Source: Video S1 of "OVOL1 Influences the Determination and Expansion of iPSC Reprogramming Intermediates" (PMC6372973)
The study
The authors turn mouse embryonic fibroblasts into induced pluripotent stem cells with a doxycycline-inducible cassette of four factors (OCT3/4, SOX2, KLF4, c-MYC). They compare low- and high-KLF4 cassettes and use cell-surface proteins to tell intermediate cells apart.

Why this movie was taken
To follow two surface markers live in high-KLF4 cells: TROP2, an epithelial cell-surface protein, and SSEA-1, an early pluripotency marker. Cells negative for both were sorted on day 6 of reprogramming, replated and filmed for about 3 days with live antibody staining. The text also cites this video for cells that were TROP2-positive; whether the file holds both kinds of clip is unsure. Panels: top left, brightfield (BF) with clock (days - h:min:s); top middle, nuclear mCherry linked to the four factors (4Fs); top right, SSEA-1 antibody (BV); bottom left, TROP2 antibody (FITC); the rest is empty. All panels are greyscale. The clock runs from 0 to 2 days 17 h 10 min. No scale bar is visible.

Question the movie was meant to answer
Do mCherry-positive cells and their progeny show TROP2, SSEA-1, both or neither over time, and how do the two signals relate in timing?

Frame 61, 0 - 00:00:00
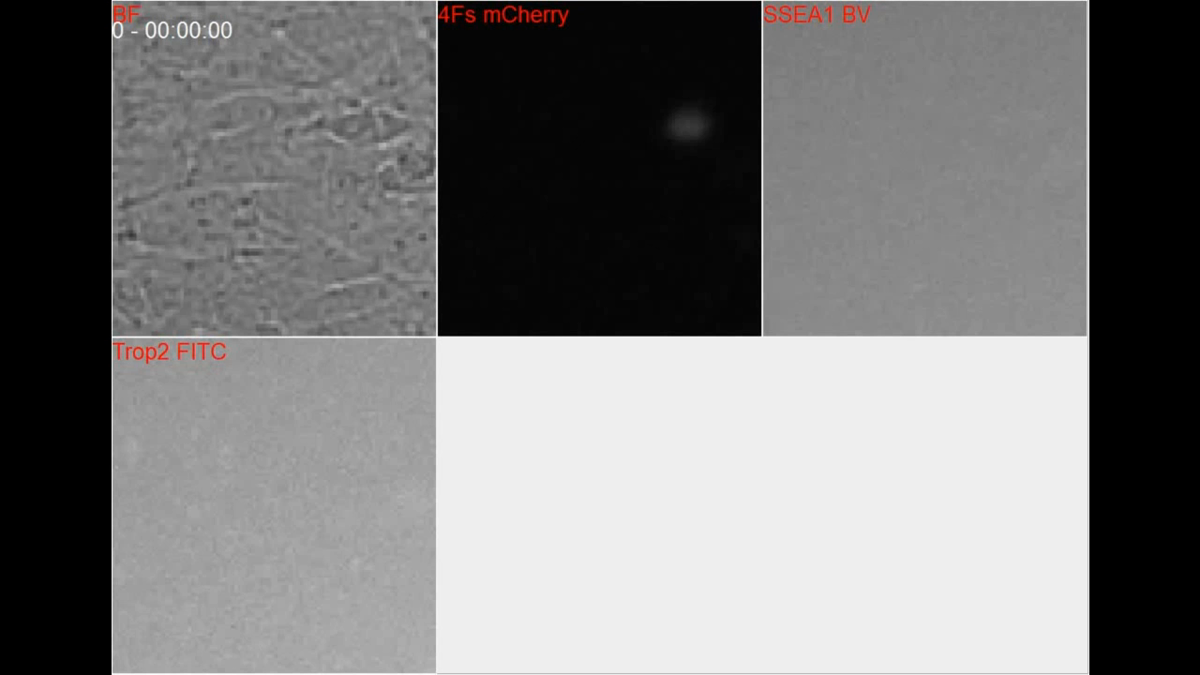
Reprogramming fibroblasts are being pushed to change identity: doxycycline drives OCT3/4, SOX2, KLF4 and c-MYC from one cassette, and linked nuclear mCherry reports which cells are expressing it. From other work, these factors silence the mesenchymal programme, and cells gain E-cadherin junctions and epithelial genes before a minority activates the endogenous pluripotency network. KLF4 directly promotes epithelial genes, so a high-KLF4 cassette should favour that step. TROP2, a transmembrane glycoprotein, reports epithelial character; SSEA-1, a carbohydrate epitope made by fucosyltransferases, appears as cells move toward pluripotency. Live antibodies can bind only what reaches the cell surface, so the movie can ask whether a double-negative cell and its daughters acquire one marker, both or neither, and in what order.

At the start, one cell in this field clearly expresses the cassette, shown by its single oval mCherry nucleus. Neither marker rises above the diffuse haze at its position, probably unbound antibody and medium, which fits its sorting as double-negative on day 6. Around it lie long, thin, spindle-like cells without clear mCherry, probably feeders or cells not expressing the cassette. The founder thus has the factors on, but no detectable sign of either surface identity yet.

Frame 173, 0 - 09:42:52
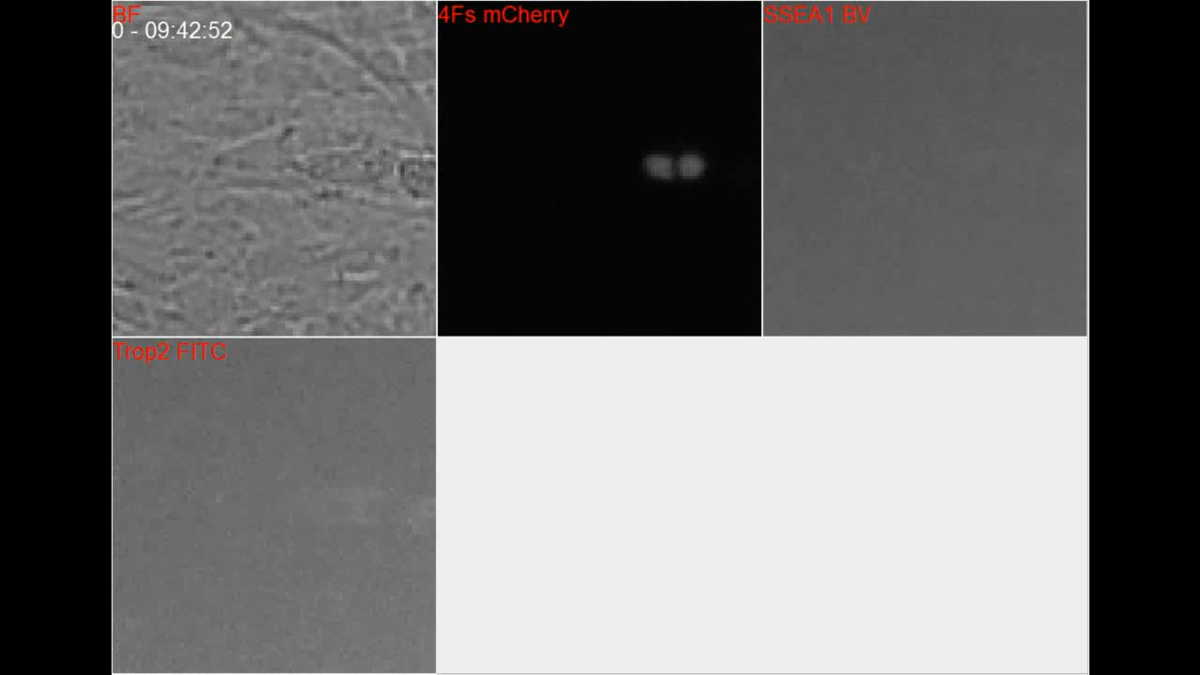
The founder has divided while keeping the reprogramming cassette on. It stays spread past 3 h, rounds up by 3 h 42 min, and at 4 h 12 min its mCherry spreads through much of the rounded cell, as expected once the nuclear envelope has broken down. At 4 h 43 min two compact mCherry masses sit in two rounded bodies, so the chromosomes have separated and cytokinesis is under way. The daughters then press together and re-spread, with two nuclei side by side by 6 h 42 min. Rounding probably reflects released adhesions and cortical tension that make room for the spindle. Both daughters carry mCherry and remain close together, so neither has visibly lost factor expression. Proliferation is expected with c-MYC in the cassette, and in other reprogramming work division is thought to help chromatin reset.

From about 9 h 13 min a faint TROP2 patch lies over the daughters, several times larger than the variation in empty parts of the field, and SSEA-1 shows no clear counterpart. This may be the first epithelial protein reaching their surface, but it sits on a falling background, which itself makes weak signal easier to see, and a similar haze has marked the granular neighbour since the start. TROP2 onset is therefore tentative.

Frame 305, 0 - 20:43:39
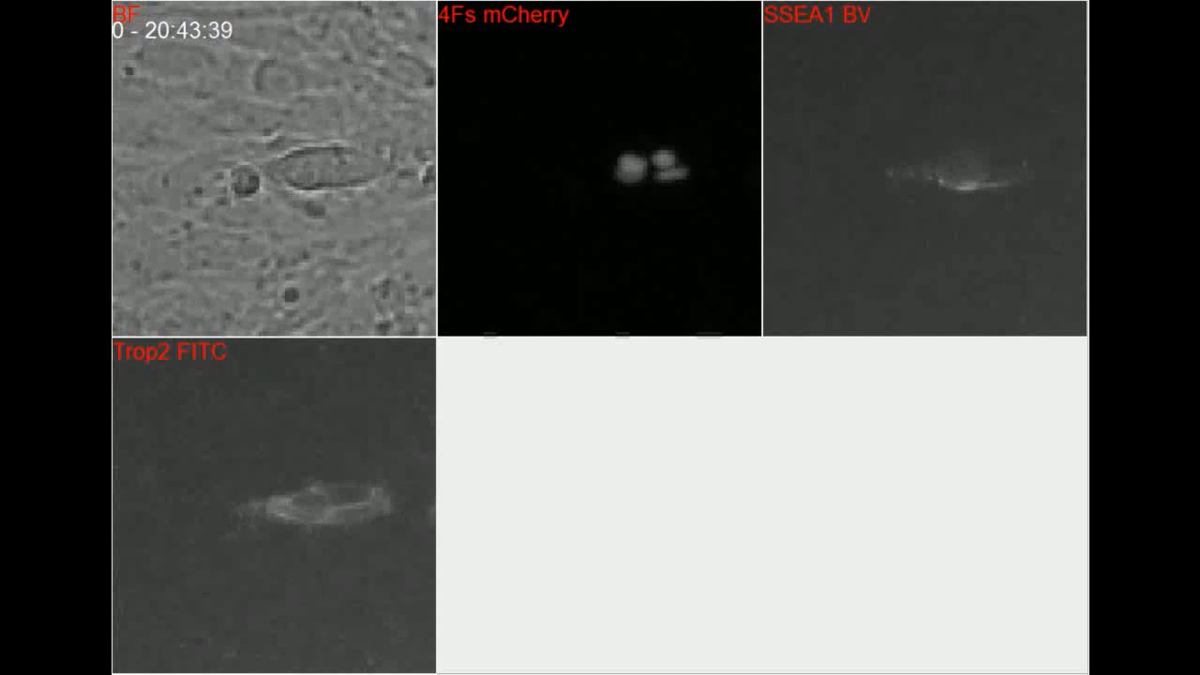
The family of cells is now switching on both surface markers, with TROP2 detectable first. TROP2 outlines the daughters by 11 h 43 min, most clearly one of them and the border between the two, so the earlier tentative patch was probably real onset. Signal at cell edges and shared borders fits a membrane protein, and suggests that these cells are taking on an epithelial-type surface.

SSEA-1 rises faintly over the same cells at about 15 h, is clear by 16 h 43 min, and from about 19 h is strongest along one outer edge. TROP2 thus leads by roughly 6 to 8 h, although different antibody brightness and fading background could exaggerate the gap. The cells gain SSEA-1 while keeping TROP2, rather than swapping one for the other.

Both daughters divide within about an hour of each other. At 15 h 13 min the mCherry of one is dim and spread out, as expected after nuclear-envelope breakdown; at 16 h 13 min her sister shows the same halo beside two small new nuclei. The founder's daughters therefore cycle almost together, in about 11 and 12 h. Four cells should be present from about 16 h 43 min, but only three nuclear outlines resolve by 20 h 44 min, and the large one is probably two overlapping nuclei. TROP2 peaks while the cells are rounded, so part of that brightness is geometry. The cells stay tightly packed afterwards, probably held by new adhesions.

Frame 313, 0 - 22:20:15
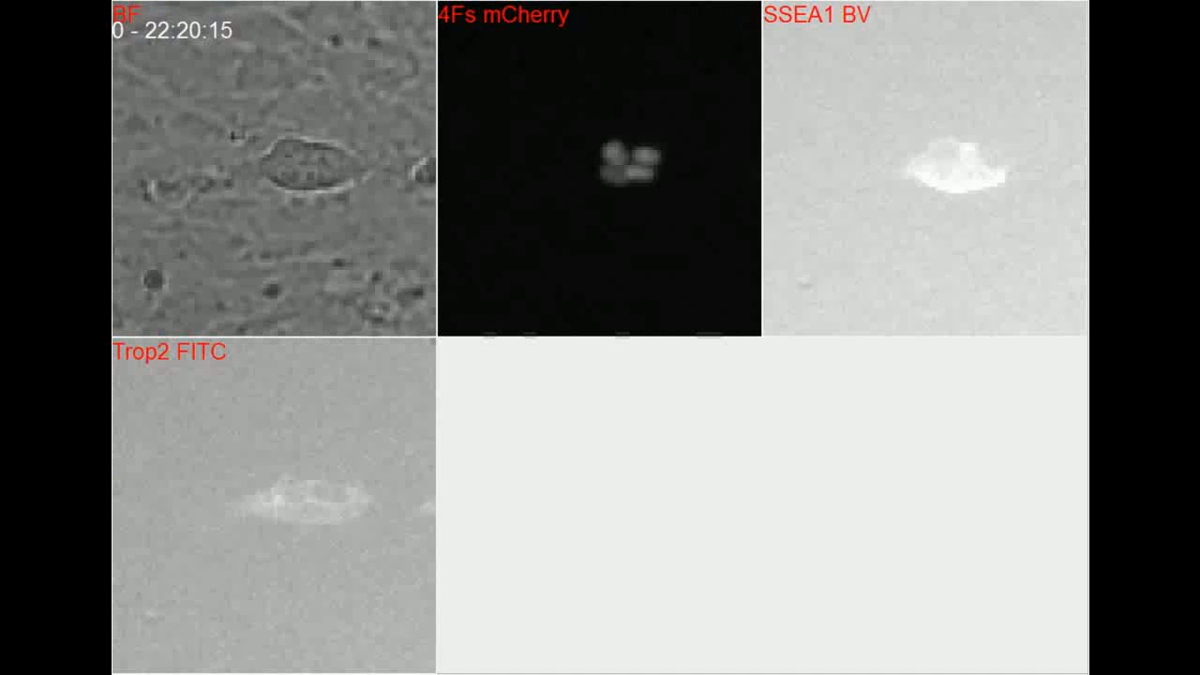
The family now resolves into four cassette-positive cells without a new division being seen. Its large mCherry outline separates into two nuclei of ordinary size beside the other pair. Both founder's daughters had already passed through mitosis near 15 and 16 h, so overlapping nuclei moving apart explain this better than a mitosis hidden in the longer gap between these two time points. The cells also draw into a shorter cluster, probably through cell-cell adhesion, and that repacking would uncover a hidden nucleus.

SSEA-1 now covers most of the cluster instead of mainly one edge, while TROP2 persists at outlines and internal borders: the family is double-positive. SSEA-1 is weaker over one cell, which may reflect uneven acquisition or cell overlap. Background rises about fourfold in the SSEA-1 channel and nearly threefold in the TROP2 channel, and loose debris shifts, suggesting fresh antibody was added. SSEA-1 over the cells doubles at the same moment, so better labelling could explain much of the apparent surge, and the brightness cannot be read as expression level.

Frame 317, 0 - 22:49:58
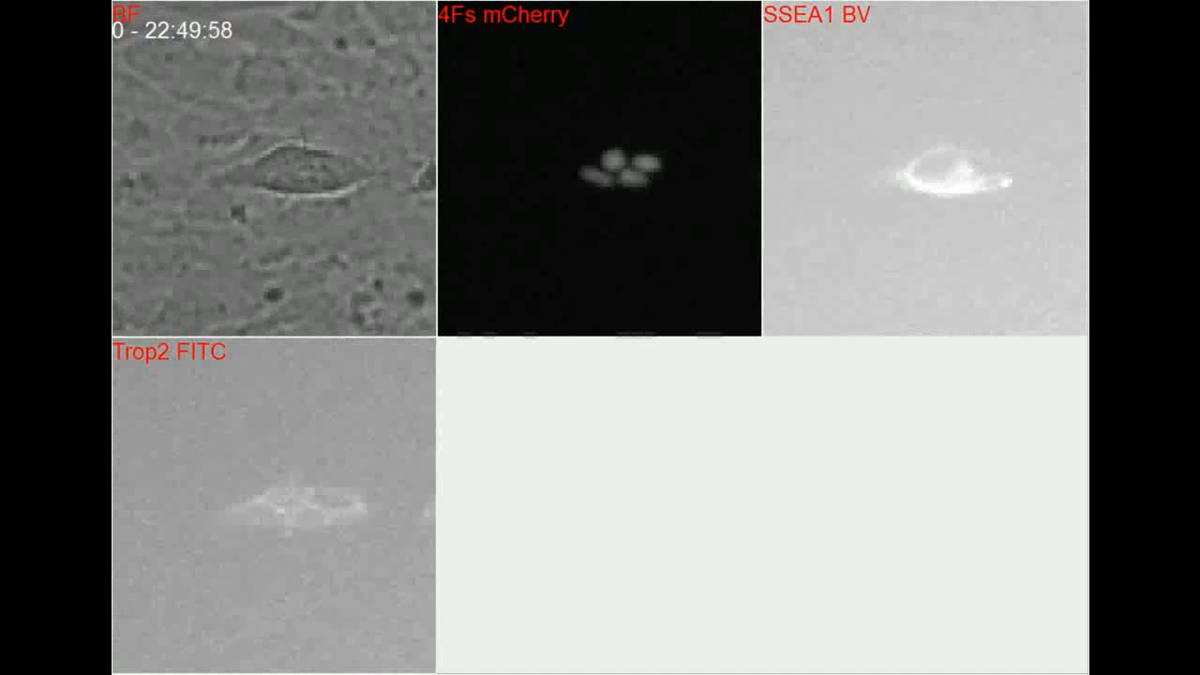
The four-cell family is re-spreading, and the cassette stays on in all four mCherry nuclei. One nucleus shifts outward and lengthens while the cluster becomes lower and more tapered. The last mitosis was more than 6 h ago, so this is more likely an established cell flattening and extending over the substrate, perhaps recovering from the disturbance of the antibody addition, than a newborn daughter rebuilding its adhesions. Cell-cell contacks keep the group together.

SSEA-1 is now clearly uneven within the family. One cell has a dim interior inside a bright rim, and the signal is strongest along one outer edge and at the cluster's tip. The same cell was already the weaker one half an hour earlier, so the difference is probably real and has sharpened as background fell. It may carry less of the epitope than its relatives, which would mean that close kin acquire SSEA-1 at different rates, or its rim may belong to overlapping neighbours. TROP2 still marks outlines and internal borders, including over this cell, so the weak-SSEA-1 cell is probably still TROP2-positive, consistent with TROP2 coming first.

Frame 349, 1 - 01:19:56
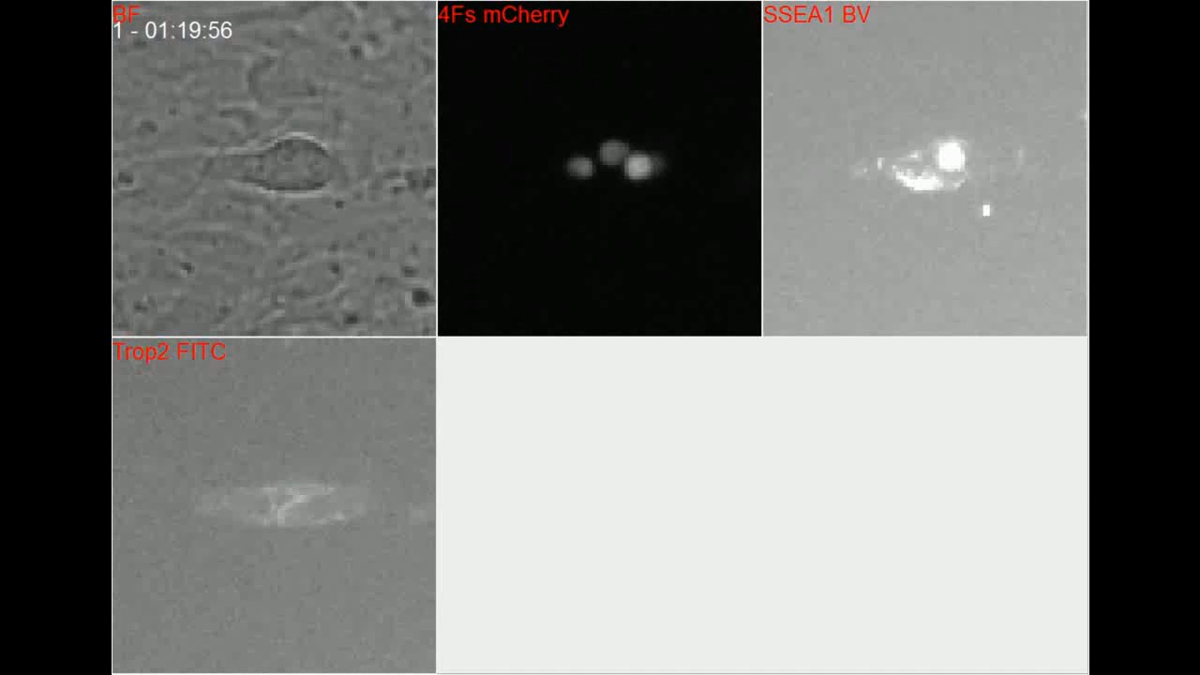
The four-cell family is packing into a more compact, rounded cluster, and its surface SSEA-1 is being reorganised. Two neighbouring nuclei close up until they look like one brighter mCherry mass with a dim shoulder. Cells probably overlap here; loss of a cell or of factor expression is less likely.

SSEA-1 changes from a nearly continuous rim to bright puncta, concentrated along one outer edge and the tapered end, while it fades from the opposite tip. Bound antibody may be cross-linking the epitope into patches, which cells can internalise or leave on retracting membrane, so the fading need not mean lower expression. The weak-SSEA-1 cell stays weak until a large bright body covers it at the end; this is probably floating debris or antibody aggregate, since a similar one appeared briefly away from the cells.

TROP2 instead stays on continuous, branching internal borders and reaches beyond the strong SSEA-1, so the epithelial-type surface persists across the family while SSEA-1 is patchier.

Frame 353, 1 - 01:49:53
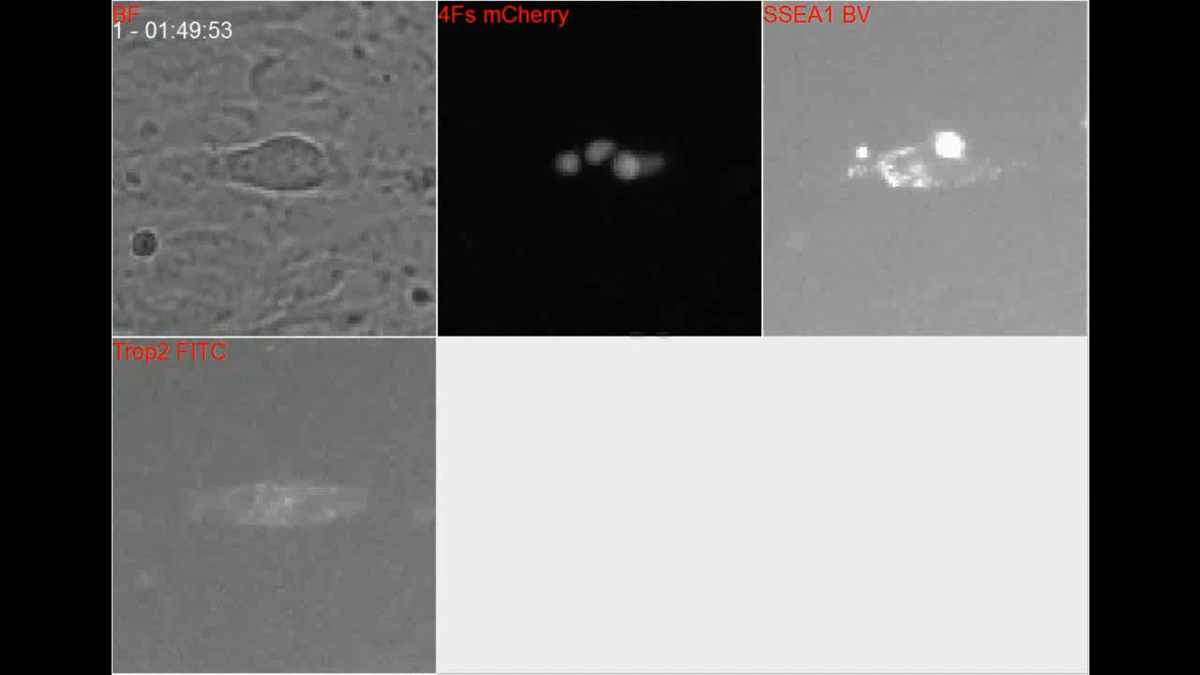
The four-cell family loosens slightly and stays intact. The dim shoulder beside the brightest nucleus now separates as an elongated fourth mCherry nucleus, which supports overlap rather than loss of a cell. Its weaker mCherry may mean lower cassette expression, but a flatter or out-of-focus nucleus would look the same.

SSEA-1 is now strongly unequal across the family. Puncta trace a ring around the cells at one end, while the two nuclei at the other end, including the dim one, lie under little more than a faint, beaded lower edge. The bright body now sits at the upper edge as the cells shift beneath it, which favours debris over cell signal. The beads running past both ends of the cluster may be patched epitope on thin protrusions or left on retraction fibres.

TROP2 still spans the whole family, including the SSEA-1-poor end, but its branching borders look more granular. Antibody-induced clustering or uptake could explain this, as could cell rearrangement or a focus change; TROP2 loss is not evident.

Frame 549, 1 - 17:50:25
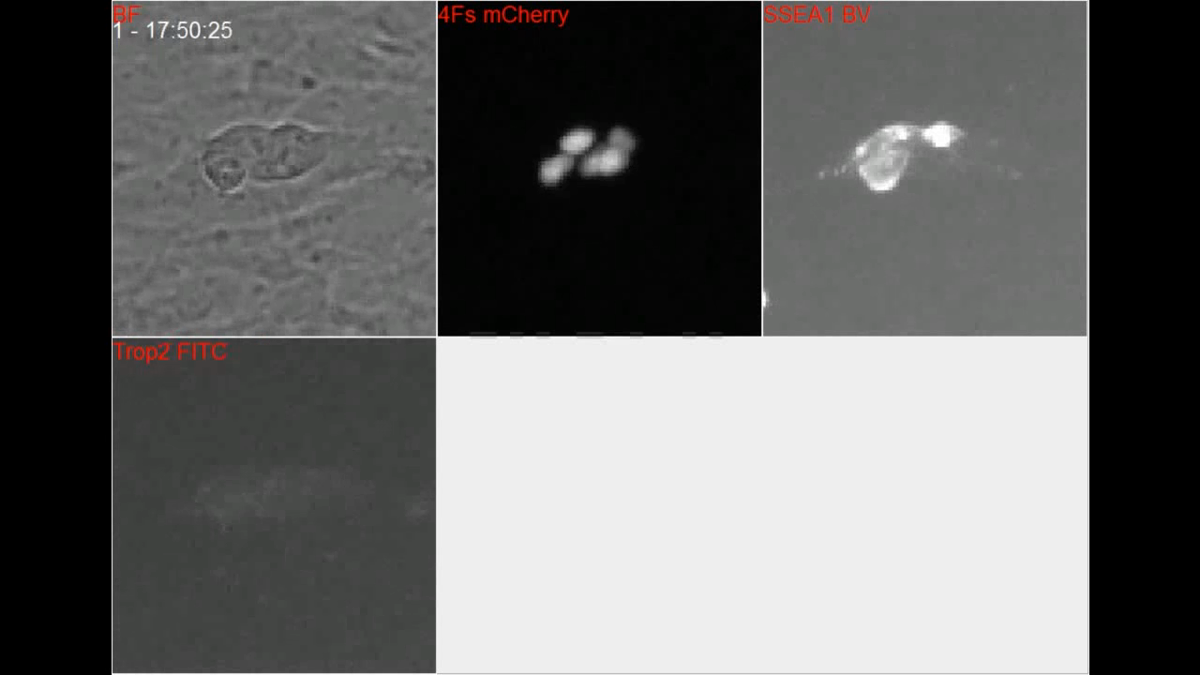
Two cells of the family enter mitosis about 9 h apart while the cassette stays on, and one relative now displays SSEA-1 much more strongly than the others. At about 28 h 20 min one mCherry signal is dim and spread beneath a bulging cell, as after nuclear-envelope breakdown, and compact nuclei follow. At about 37 h 20 min the same halo appears in the bulging outer cell that carries the SSEA-1 rim, so the SSEA-1-rich cell is cycling too. Six nuclei are therefore expected, although overlap within the bilobed mass hides some of them. Nuclear mCherry is also brighter on average than at the start of this interval, which fits rising cassette expression but also stacked nuclei. The cells remain in a tight, lobed cluster, which fits persistent cell-cell adhesion.

SSEA-1 grows into a smooth, continuous rim around the rounded outer cell, clear from about 34 h, and it remains there after that cell divides, while puncta persist along the neighbouring edge. Newly exposed epitope probably binds free antibody there faster than it is clustered or internalised. Relatives at the opposite end remain SSEA-1-poor, supporting uneven acquisition.

TROP2 still outlines cells at 31 h, then fades to a faint haze across the family. Falling background suggests antibody depletion, bleaching or uptake, so this cannot establish TROP2 downregulation.

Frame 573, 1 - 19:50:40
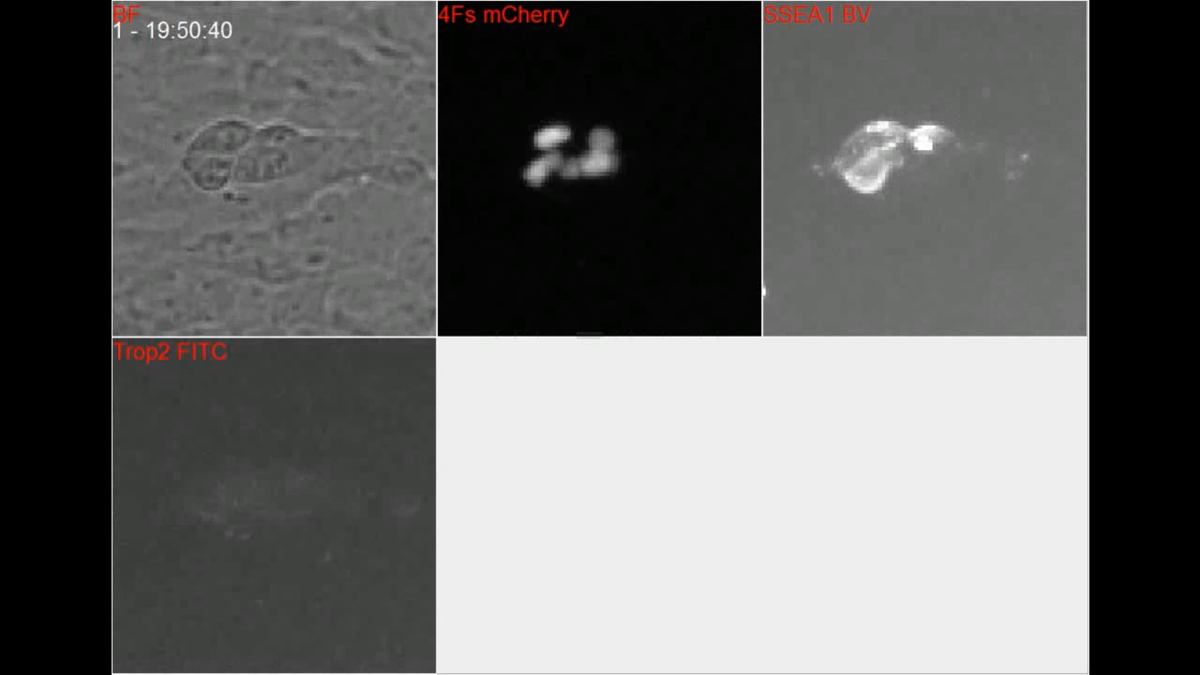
The family now resolves into at least five cassette-positive cells, and SSEA-1 stays unequal among them. The bilobed mCherry mass separates into a bright nucleus and a small, dimmer one. Two mitoses since the four-cell stage predict six nuclei, so another is probably still hidden, most likely in the elongated signal of the outer cell. No new division is evident. Cell outlines become clearer while the cluster stays intact, so the cells are probably settling into a new packing after division.

SSEA-1 still rings the outer cell most strongly, but a thinner, speckled outline now also follows its upper neighbour, with a sharp boundary between them. That neighbour may be presenting more epitope, or the rearrangement may simply expose its edge. The large cell at the opposite end remains SSEA-1-poor despite strong mCherry, so cassette expression alone does not predict SSEA-1.

The bright body I called debris moves with the dim nucleus beneath it, so it is attached: either capped epitope or a stuck antibody aggregate.

TROP2 remains a barely detectable haze, too weak to tell which cells still carry it.

